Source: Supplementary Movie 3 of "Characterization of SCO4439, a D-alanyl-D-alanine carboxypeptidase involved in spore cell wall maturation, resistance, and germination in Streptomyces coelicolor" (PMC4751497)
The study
The authors examine SCO4439, which encodes a D-alanyl-D-alanine carboxypeptidase, an enzyme that removes the last D-alanine from cell wall precursors. They compare wild-type bacteria with a transposon mutant (SCO4439::Tn5062), in which the start of SCO4439 and most of the neighbouring gene SCO4440 are missing, and with mutants given back pieces of this region.

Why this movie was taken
It films spores of the mutant carrying pBRB3, an integrated plasmid with an intact SCO4439 gene and its own promoter. Companion movies show other strains. Spores were first incubated on GYM medium, then inverted in a dish and filmed at 30 °C. This is a single panel of unstained cells in interference contrast on a confocal microscope; there is no fluorescent marker, and grey levels report only optical contrast. The methods give one image every 10 min for 12 h, but this file has about 30 frames, so the time per frame is uncertain. No clock or scale bar is visible in the frames supplied.

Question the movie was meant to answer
How do the size and shape of the spores, and any growth from them, change over time in this strain?

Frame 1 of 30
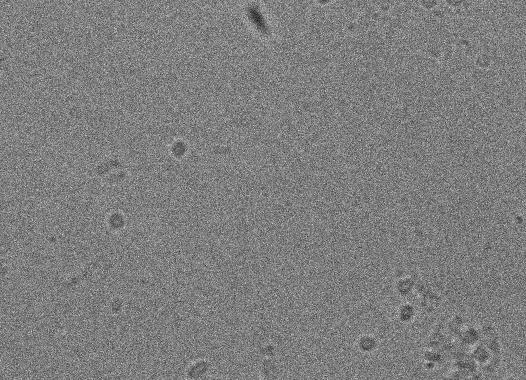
These are spores of *Streptomyces coelicolor*, each a dormant, thick-walled cell able to found a new branching mycelium. In this genus, a germinating spore typically takes up water, loses refractility and swells, remodels its wall, then pushes out one or more germ tubes that elongate by inserting new peptidoglycan at their tips. SCO4439 should act on that wall: by removing the terminal D-alanine from pentapeptide stems, a carboxypeptidase leaves them unable to donate to the usual D,D-transpeptidase cross-links, so it can tune how tightly the wall is knitted. Here the mutant has regained SCO4439, while most of SCO4440 should still be missing. The movie therefore asks whether the enzyme alone supports controlled swelling and outgrowth; judging rescue needs the companion strains.

At the start, the spores are still compact and rounded to slightly oval, some isolated and others clustered, and none shows a convincing germ tube. They are probably before outgrowth, but earlier incubation on GYM may already have started hydration and swelling, and this frame gives no dormant baseline. Size differences among them could be real or reflect focus, since several lie faintly out of plane. The dark elongated body apart from the cluster could be a spore pair, a short hyphal fragment or debris; I would not call it germination.

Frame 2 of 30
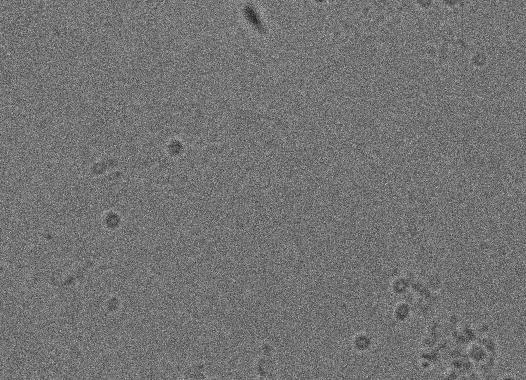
The spores are still in the phase before clear outgrowth. The well-focused isolated ones keep the same rounded outline and roughly the same diameter, so there is no measurable swelling over this single interval. That doesn't mean they are inactive: in *Streptomyces*, rehydration, renewed metabolism and early wall remodelling come before any visible change in shape, and unstained contrast would not reveal them.

The one place to watch is beside the upper spore at the edge of the cluster, where a short, curved body now stands out more clearly. It could be a young germ tube, where new peptidoglycan has begun to extend the cell at one pole, but a faint trace was already there and its junction with the spore is unclear. Because all the cells shifted together and focus changed slightly, a neighbouring spore chain or fragment coming into focus explains it equally well. Only continued lengthening from a fixed base would show germination.

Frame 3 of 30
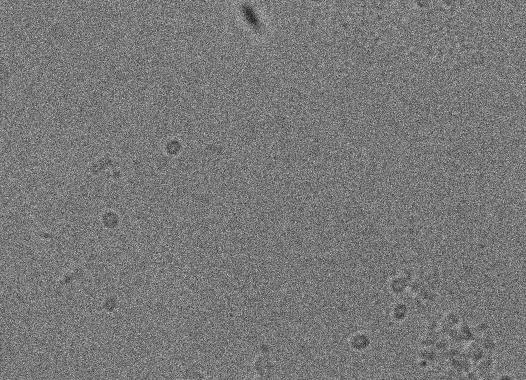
The spores still show no outgrowth: the isolated ones stay rounded, without a bulge or tube at any pole. The best-resolved one has gone from a dark centre to a paler interior with a darker rim, and its outline looks marginally wider. A hydrating spore would change this way, since water uptake lowers the refractive index of the dehydrated cytoplasm as the wall gives under turgor. But focus has shifted in the same interval, with one spore near the edge of the field almost vanishing while parts of the cluster become clearer, so I would not count this as swelling unless the wider outline persists.

The curved body beside the upper spore of the cluster has not lengthened and is now less distinct, which weakens the germ-tube reading and favours a neighbouring spore chain or fragment passing through focus. Any SCO4439-dependent wall remodelling at this stage would be invisible here.

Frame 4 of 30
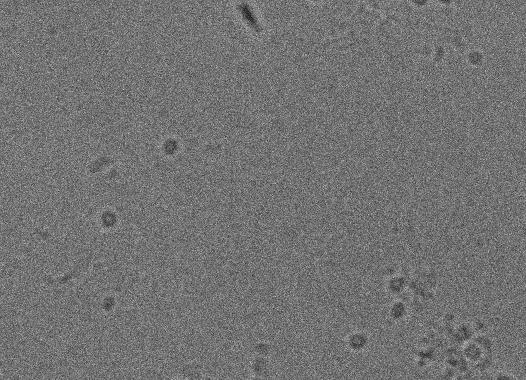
The spores remain in the stage before clear outgrowth, with the isolated ones still rounded and showing no bulge or tube. Their interiors have darkened again, so the paling was focal, but the slight widening has persisted: the well-focused isolated spores now cover roughly a tenth to a fifth more area than two frames ago. That makes slow swelling plausible, as water enters and turgor stretches a loosening wall, although the gain is still close to what focus could produce. The spore that had almost vanished near the edge of the field is back, which shows how much focus varies.

Among the isolated spores, two faint elongated bodies are now more continuous, one with a thin, curved extension. These could be germ tubes or short hyphae lying out of plane, which would mean that germination is uneven across the population. Both already had traces in the previous frame, however, and neither joins clearly to a spore, so sharper focus on existing material is the safer reading. Lengthening at a free tip while the other end stays fixed would be the sign of polar wall growth.

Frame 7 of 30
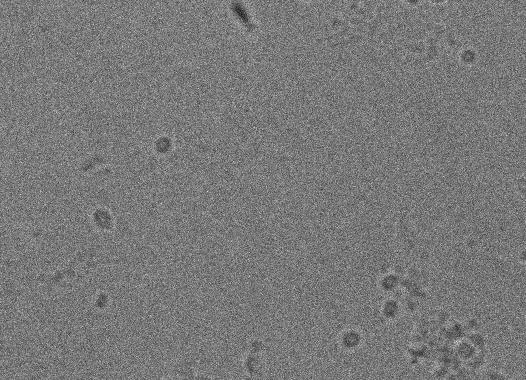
The spores are swelling, and one is doing so ahead of its neighbours. The middle of the three isolated spores was nearly round, then turned oval and stayed so, ending about a quarter larger in projected area with a paler, uneven interior. Unlike the earlier brief paling, this change has persisted, so focus alone explains it less well. Water uptake would lower the interior's refractive index, while turgor stretches a wall loosened by hydrolases and rebuilt with new peptidoglycan. The long axis may mark where a germ tube will emerge, but that is a guess: no tube is visible, and tilting of an oval spore remains possible.

The other well-focused spores have widened too, by only about a tenth over these frames, which adds to the small gain already seen. The lowest of the trio has not grown over the same frames, so this is not a shared change in focus, and germination timing is uneven. The faint elongated bodies have faded or broken up rather than lengthened, and the curved body at the cluster only fluctuates, which further weakens the germ-tube reading. Whether this swelling is SCO4439-dependent cannot be judged here.

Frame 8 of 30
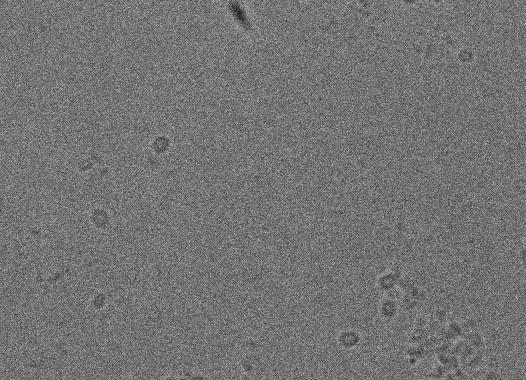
The spores still show no germ tube, but the slow swelling holds. The middle of the three isolated spores looks rounder than a frame ago, yet it has also lost nearly half its contrast, so its oval ends are hard to see. It remains clearly broader than at the start, which is what turgor-driven stretching fixed by new peptidoglycan should leave behind.

The isolated spore beside the cluster has become broader along one axis, with a paler interior and a dark rim, and the upper spore at the cluster edge looks similarly oval and open-centred. Either could be taking up water and yielding unevenly at a loosened wall. Spores across the field paled together while the cluster lost definition, which points to a shared focal change, since germinating spores rarely act in step; the paling is therefore not evidence of hydration, whereas the wider outlines have built up over several frames. The oval outline beside the cluster is worth following: growth would keep it and add to it. The curved body has broken into separate spots, with no sign of tip extension.

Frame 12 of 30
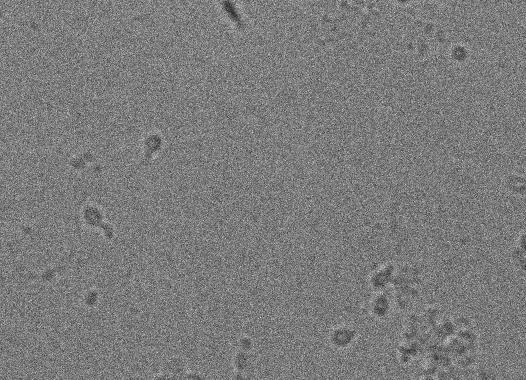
Germination is now visible: at least one spore has broken symmetry and put out a germ tube. The middle of the three isolated spores first shows a small point at one pole, at the end of its earlier long axis, which then lengthens step by step into a narrow-necked process while the spore body stays in place. Growth from a fixed base is what the earlier faint bodies lacked. In *Streptomyces*, DivIVA-based complexes gather at such a site and direct new peptidoglycan into the tip, while turgor drives extension (PMC5693915); that machinery is inferred here.

Swelling came first. The germinating spore and its well-focused neighbours are now about a sixth wider than at the start, whereas the lowest of the trio has kept its size, so the gain is real and not focal. The isolated spore above tapers, then gains a short tail, probably a second tube starting later, although a faint trace already lay there. The upper spore at the cluster edge has stretched along one axis, and the isolated spore beside the cluster is becoming pointed, so both may be about to follow. The mutant carrying SCO4439 can therefore swell and germinate, but this alone doesn't show rescue.

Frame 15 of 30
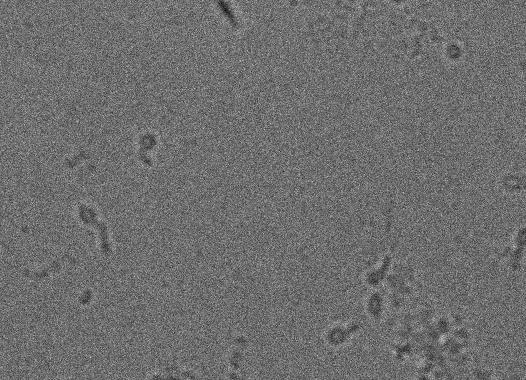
Outgrowth is spreading through the population, and the new growth is going into the tubes while the spore bodies, which had been swelling, now change little in size. The tube on the middle isolated spore has about doubled in length, curving as it goes, while its base stays at the same pole. That fits wall insertion confined to the tip, which can change heading as it advances.

The isolated spore beside the cluster has turned its point into a short tube, and the upper spore at the cluster edge now carries a clear process at one end, so both likely followers have germinated. The spore below that one is more elongated but has no clear tube. In the uppermost spore of the isolated trio, the tail has lengthened and turned at its end, which favours a true tube, but it is pinched or out of focus at its base.

A far isolated spore is still round, so commitment remains staggered. Faint thread-like bodies also look longer, including a beaded line beyond the upper cluster-edge spore where faint marks lay before any tube emerged, so I would not count them as growth; focus also dipped and recovered here.

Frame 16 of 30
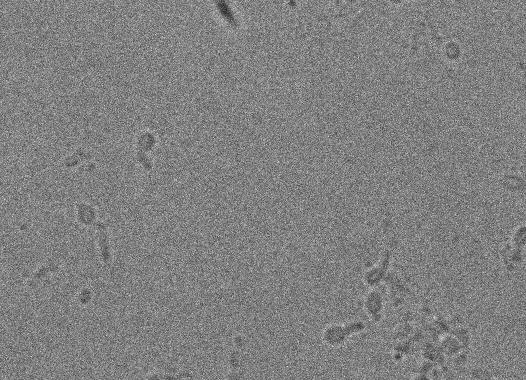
Tip growth continues in the spores that have already germinated, and one more is probably starting. The spore beside the cluster gives the clearest case: its tube is noticeably longer and ends bluntly, while the round body behind it has barely changed. New wall is therefore still being added mainly to the tube, as expected of polar growth.

The middle isolated spore's tube has also advanced modestly at its far end. Its neck has nearly disappeared, but body and tube keep their alignment, so I read this as the neck lying out of focus rather than the tube detaching. The upper spore at the cluster edge has lengthened its process by a similar small step.

The spore below it now has a small knob at its lower pole, probably an emerging germ tube, though an adjacent particle could look the same. The far isolated spore is still round. Spore interiors paled together across the field, so that is focus rather than synchronous hydration.

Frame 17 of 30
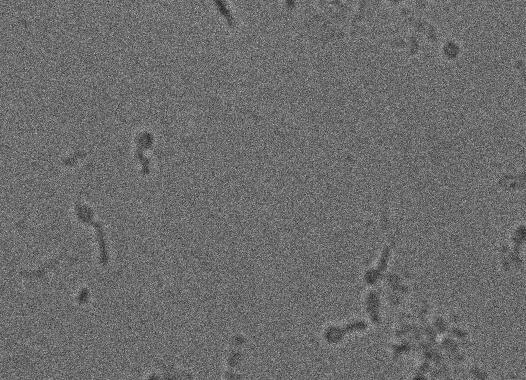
The germinated spores keep extending, and this interval also clarifies which processes belong to which cell. The middle isolated spore's body and tube are joined again by a visible neck, so the earlier gap was focus and the germ tube never detached. The uppermost spore of the trio now runs continuously into its kinked tail, which has also lengthened by about a quarter, so it is almost certainly a true germ tube.

Beside the cluster, the spore's tube has advanced slightly at its far end while the body stays round, consistent with continued tip-directed wall insertion. In the spore between it and the upper cluster-edge spore, the knob now merges into a tapered, slightly longer pole. That favours an emerging tube over an adjacent particle, though it still needs to lengthen.

The far isolated spore remains round. Spore bodies darkened together, a focal effect rather than a change in hydration, so small width differences aren't interpretable here.

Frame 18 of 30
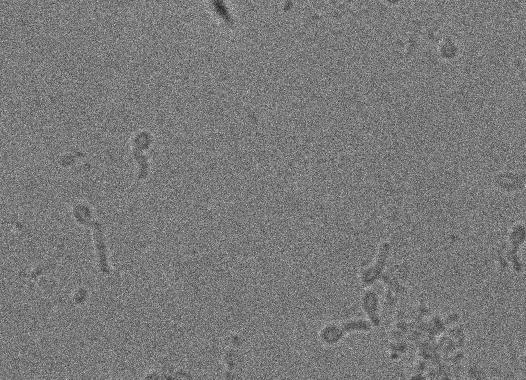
The germinated spores keep feeding growth into their tubes. The middle isolated spore's tube gives the clearest gain: its free end has moved farther from a body that stays the same size, while the tube's width holds roughly constant. That is the pattern expected when new peptidoglycan goes in at the tip and the wall behind it stiffens enough to resist widening.

The tube of the spore beside the cluster has also advanced, and its tip now nearly meets the tapered pole of the neighbouring spore. That pole has become a narrow process continuous with its body, strengthening the case for a germ tube, although its length has changed little. The upper cluster-edge spore and the uppermost of the trio show only marginal gains.

A spore at the field's edge now shows a curved process, but traces were already there, so sharper focus may have revealed it. The far isolated spore remains round, so germination is still staggered. Paler interiors across the field are again focal.

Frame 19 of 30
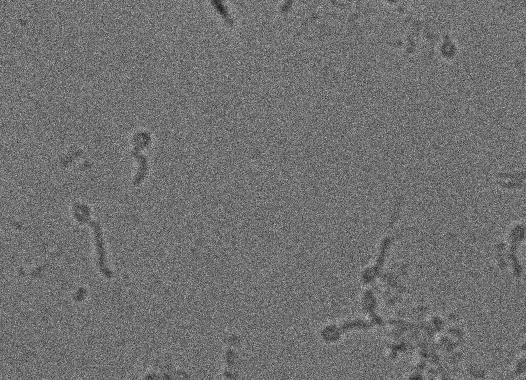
Germ tubes are lengthening by tip growth, and the last clearly round spore may be joining in. The uppermost spore of the trio gives a cleaner gain than before: its tail is now a continuous curved tube reaching farther from an unchanged body, which confirms germination there. The middle spore's tube has advanced slightly and bends at its end, as when the site of wall insertion shifts off-axis.

The upper cluster-edge spore's tube has advanced by a step like its neighbours'. A faint, thin thread also lies beyond its tip, but counting it would roughly double the tube in one interval, and faint beaded marks were present along this course before the spore germinated. The thread is therefore more likely separate out-of-focus material than new hypha. The spore below has a slightly longer process, now touching or crossing the neighbouring tube.

The far isolated spore has become teardrop-shaped, possibly an emerging tube, though specks lie nearby. Tubes look thinner and darker everywhere, a focal effect rather than narrowing.

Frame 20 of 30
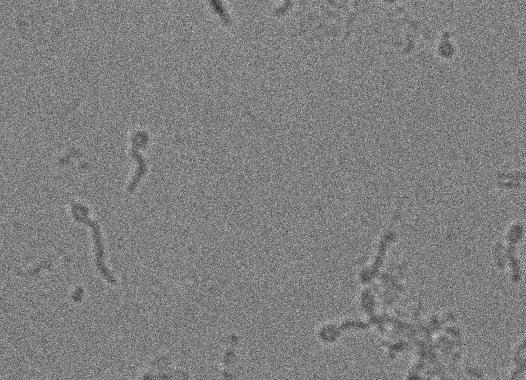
The two germinated spores of the isolated trio are in active tip extension, with clear gains. The middle spore's tube has added roughly a sixth of its length and the uppermost spore's shorter tube about a fifth, nearly equal distances and both beyond the small shared drift of the field. Their bodies keep their size and the tubes their width, so new wall is still probably going in mainly at the tips. The middle tube has continued along its recent bend, and the lowest of the trio remains compact with no clear tube.

The far isolated spore's point has persisted as a blunter knob, which makes an emerging germ tube more likely, though it must still lengthen.

Beside the cluster, the tube now looks continuous with a filament beyond the crossing. A faint trace already lay there and two tubes meet at that point, so neither the owner nor the growth is certain. The upper cluster-edge spore's tube itself has advanced a little, while the faint thread beyond it has dimmed, so I leave that thread out of its growth.

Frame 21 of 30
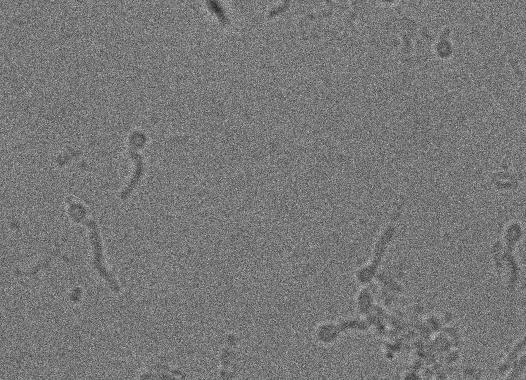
The germinated spores keep extending from their tips. In the isolated trio, the middle tube has added roughly a seventh of its length and the shorter uppermost tube about a fifth, so the two tips have again advanced by nearly equal distances, at about the pace of the last interval. Their round bodies have not enlarged, so new wall probably still goes into the tubes, whose tips hold to gently curving paths. The lowest spore of the trio remains compact.

The upper cluster-edge spore's process also reaches farther; a faint thread again lies ahead of its tip, but the process has not suddenly extended into it.

Beside the cluster, the first tube ends near the crossing and the filament beyond has broken into spots, so the continuity I noted was probably overlap rather than one hypha. One of those spots is probably the tip of the tube from the spore below the upper cluster-edge spore, which has turned past the crossing and lengthened. The far isolated spore's knob persists as a longer, narrow process, which favours late germination. Paler spore centres across the field are focal.

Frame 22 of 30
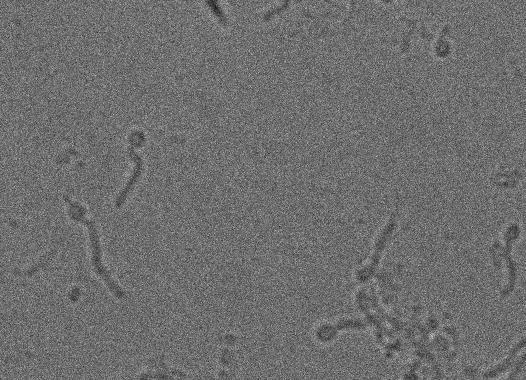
The middle spore of the isolated trio may be opening a second growth site. A thin, pointed process now stands out at the pole opposite its established tube, where only a faint trace lay before. *Streptomyces coelicolor* spores are known to make one or two germ tubes (PMC5693915), each presumably needing its own polar wall-building complex. Sharper focus could have revealed this one, so it must lengthen to count.

The established tubes keep extending meanwhile. The uppermost spore's tube has gained about a sixth of its length and rejoined its body through a visible neck, and the middle spore's tube has gained about a tenth. Neither body has enlarged, so a new site, if real, has not visibly halted the first.

The spore at the field's edge now has a longer tube with a hooked end, probably growth plus better focus. At the crossing, the tube of the lower cluster-edge spore keeps advancing along the cluster, while the tube it met, from the spore beside the cluster, has barely advanced. The lowest of the trio remains compact, and the far isolated spore's short process has lengthened slightly.

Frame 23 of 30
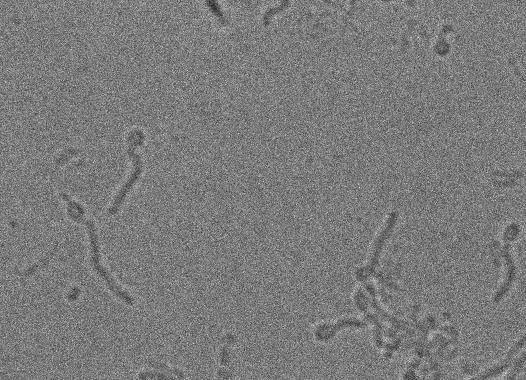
The germ tubes keep extending by polar growth, and the middle spore of the isolated trio now probably has two growth sites. The process opposite its main tube has persisted as a thicker, slightly longer projection joined to the body, which favours a second germ tube, although the gain is close to focal variation. Its main tube has meanwhile added roughly an eighth of its length at the free end, and the uppermost spore's tube a similar fraction, without either body enlarging. The first tip has therefore not visibly slowed, so precursor supply probably isn't yet limiting.

The spore at the field's edge has also lengthened its tube, whose end now points obliquely back across the field, as expected if the tip changes heading while the older wall stays put.

At the cluster edge, a filament now runs from inside the cluster to a dark end just short of the upper spore's base. With a gap still between them, a hypha growing out of the cluster is at least as likely as a second tube from that spore. The lower cluster-edge spore's tube continues to lengthen along the cluster. The far spore's process has bent and grown slightly, and the lowest of the trio remains compact.

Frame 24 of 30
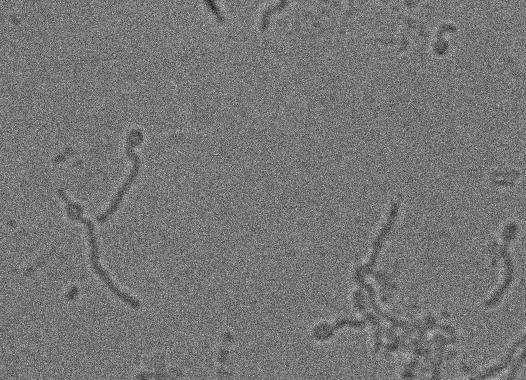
The middle spore of the isolated trio is now growing from both poles. The process opposite its main tube has lengthened by at least a third while keeping its base, so I now count it as a second germ tube. The main tube gained about a tenth, close to its previous pace, so opening the second site has not clearly slowed the first.

The uppermost spore's tube has gained nearly a fifth and its tip now lies close to the base of the middle spore's main tube. The field-edge spore's tube has advanced by roughly an eighth along its curve. At the cluster edge, the upper spore's process also reaches farther. The filament from the cluster has closed the gap to that spore's base: its dark end has moved on by nearly a spore diameter while the rest stayed in place. That is tip growth toward the spore, which makes a hypha arriving from the cluster likelier than a second tube leaving the spore.

The far spore's process has extended into a small hook, making late germination likely. The lowest of the trio remains compact.

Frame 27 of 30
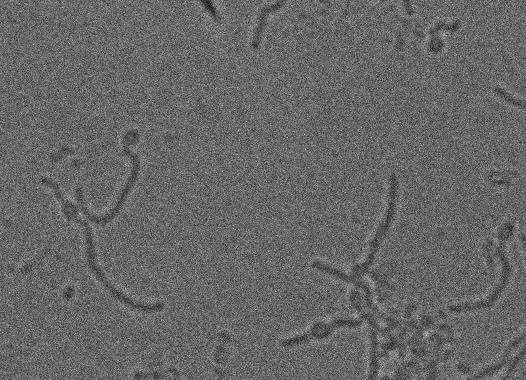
The mutant spores carrying SCO4439 are moving from single germ tubes toward a multi-tipped young mycelium. The spore beside the cluster has opened a second growth site: a stub appears opposite its first tube and lengthens steadily into a process longer than the spore body. Bipolar outgrowth is therefore not unique to the middle trio spore, whose two tubes also both lengthened; its main tube gained about a quarter.

The uppermost spore's tube met the base of that main tube, then turned and kept growing. The tip was probably deflected or passed over it; fusion isn't shown. The field-edge spore's tube gained well over a third around a bend, and the far spore's lengthening hook now confirms late germination.

At the cluster edge, the hypha that had reached the upper spore's base now passes it, and its tip advances steadily into open space. This fits growth out of the cluster, though a tube or branch from the spore isn't fully excluded. The tube of the lower cluster-edge spore, past the crossing, has become a long straight hypha that leaves the field, while the first tube of the spore beside the cluster still ends at the crossing. The lowest trio spore stays compact.

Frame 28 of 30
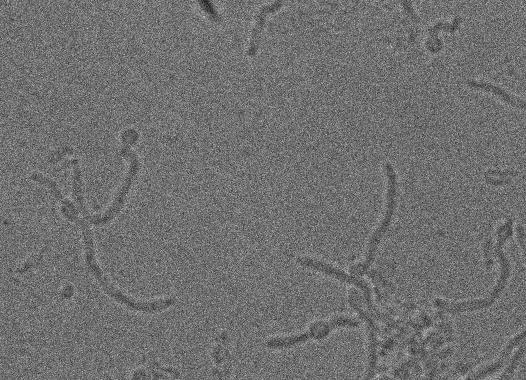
The young mycelium is now extending from many tips at once, and younger tubes add about as much wall as older ones. In the middle trio spore, the short second tube and the long main tube advance by nearly equal distances, although that is about a third of one's length and a tenth of the other's. If wall went in along the whole tube, the longer one should gain more, so this supports insertion confined to the tips.

Rates still differ between tips. The uppermost spore's tube gains roughly twice as much as most others and now runs well beyond the middle spore's tube, so contact did not stop it; passing over or under is likelier than fusion. Beside the cluster, the second tube lengthens by more than half while the first barely moves where it meets another hypha, perhaps blocked or hidden there.

The hypha leaving the cluster keeps advancing. The far spore gains little, and the lowest trio spore stays compact.

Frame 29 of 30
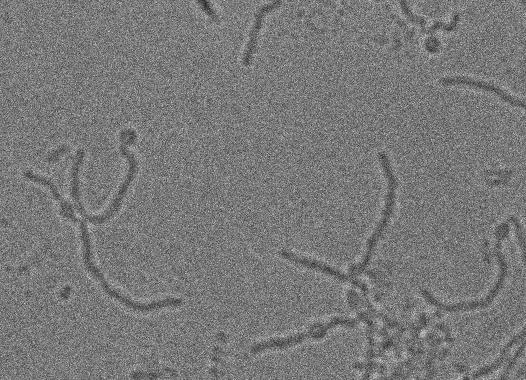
The young mycelium is still growing from many tips, but the tips now clearly differ in speed and heading. The field-edge spore's tube shows steering best: after running past the cluster, its new end turns sharply away from it, while the older curve stays put. Only newly inserted tip wall can take a new direction, so the polar growth site has probably shifted off-axis; avoidance of the crowded cluster is only a guess.

A hypha entering from outside the field advances furthest, more than twice as far as either tube of the middle trio spore. A longer hypha behind the tip could supply more precursors, though its origin is out of view. The hypha leaving the cluster and the second tube beside it also gain strongly. That spore's first tube now seems to reach the hypha it met, but overlap hides its tip.

Near the far spore, another hypha growing in from beyond the field now reaches the spore's neck. Its visible end lay short of the spore before, so it has probably grown, although sharper focus helps. The lowest trio spore remains without a tube, so germination is incomplete.

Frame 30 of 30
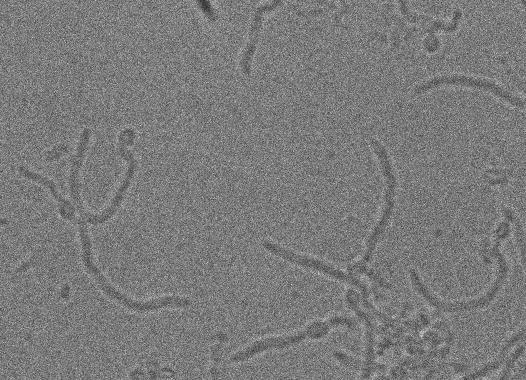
The young mycelium is still expanding by tip growth, and the pace is set tip by tip. The hypha from outside the field again advances furthest. The uppermost trio spore's tube, the field-edge spore's tube and the second tube beside the cluster follow, each gaining about two and a half to three times as much as either tube of the middle trio spore. That spore's two tips still advance almost equally despite their different lengths, which again fits wall insertion confined to the tips. The field-edge tube keeps curving away from the cluster.

The spore below the upper cluster-edge spore is now seen plainly joined to the long tube that turned past the crossing and runs along the cluster. It is the hypha that its neighbour's first tube met.

No convincing side branch is visible, and the lowest trio spore remains compact. Germinated spores keep small, rounded bodies, about two and a half hyphal widths across, while tubes carry the growth, so after early swelling this strain can establish polarity and sustain extension. Whether SCO4439 restored normal size and timing needs the companion strains.

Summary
A *Streptomyces* spore founds a mycelium by swelling, breaking symmetry and extending a tube, driven by turgor, from a wall-building site at one pole. In frames 1–12 spores that later germinate swell slowly, reaching about a sixth more in diameter, while the lowest trio spore keeps its size. At frame 9 the middle trio spore shows a point that becomes a germ tube. By frame 15 the spore beside the cluster and the upper cluster-edge spore have followed, and the uppermost trio spore's tail is continuous by frame 17. From frame 22 the middle spore grows from its opposite pole too, and from frame 25 so does the spore beside the cluster. The lower cluster-edge spore's tube passes its neighbour's at frames 19–21 and leaves the field by frame 26. By frame 30 tubes run many spore diameters, curving and crossing, while bodies remain small and round. The lowest trio spore never germinates.

This fits a switch from general swelling to tip-confined wall insertion. SCO4439 may tune the cross-linking of that wall, but its activity is not visible here. No clock is shown; the first point falls near 3.3 h if 30 frames span 12 h, or 80 min at 10 min per frame.

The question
The movie answers it for shape and relative size. Germinating spores swell by about a sixth in diameter (frames 1–12), put out one tube (frames 9–18), sometimes a second opposite it (frames 22–30), and form long, unbranched-looking hyphae. Once tubes emerge the bodies stop enlarging much, ending about two and a half hyphal widths across. Focus adds noise, earlier incubation removes the dormant baseline and no scale bar gives absolute size. Germination is staggered and incomplete.

The companion movies support restored size control, cautiously. The wild-type spore also stays small behind its tube. In the uncomplemented mutant one attached round body widens from about four to five hyphal widths, and in the strain with the altered SCO4439 a body of similar relative size later shrinks and fades. Both begin with mycelium already grown and show one clear balloon each, so timing and frequency cannot be compared. Published work also describes marked spore swelling in this mutant, yet SCO4439 alone had minimal effect on its altered muropeptides under sucrose stress (PMC12402492), so rescue of shape need not mean rescue of all wall chemistry.

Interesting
First, tips of one spore may share a growth budget. The two upper trio spores' single tubes advance almost equally in frames 20–23. Between frames 23 and 30 the uppermost spore's single tube gains about as much as both tubes of the middle spore together. However, the middle spore's main tip keeps its earlier pace, so the difference comes from the other tube speeding up, and the upper cluster-edge spore's tube gains only about two thirds as much. Confidence is low. Tracing total length against tip number in many spores, with nutrients varied, would test it.

Second, second tubes emerge opposite the first in two spores. Beside the cluster the first tube stalls at the crossing from about frame 19 and the second appears at frame 25, which could mean a blocked tip frees resources. The middle spore's first tube was still growing, so blockage isn't required. The position is fairly sure, the cause a guess. DivIVA-GFP imaging with microfabricated barriers would test it.

Third, bodies swell until a tube emerges and then nearly stop, with tubes leaving through a narrow neck (frames 1–18, 23, 30). The old wall may stiffen, or growth may be redirected to the tip. Confidence is moderate for the size change and low for the cause. Fluorescent D-amino acid pulses and electron microscopy, compared across strains, would show where new wall goes.

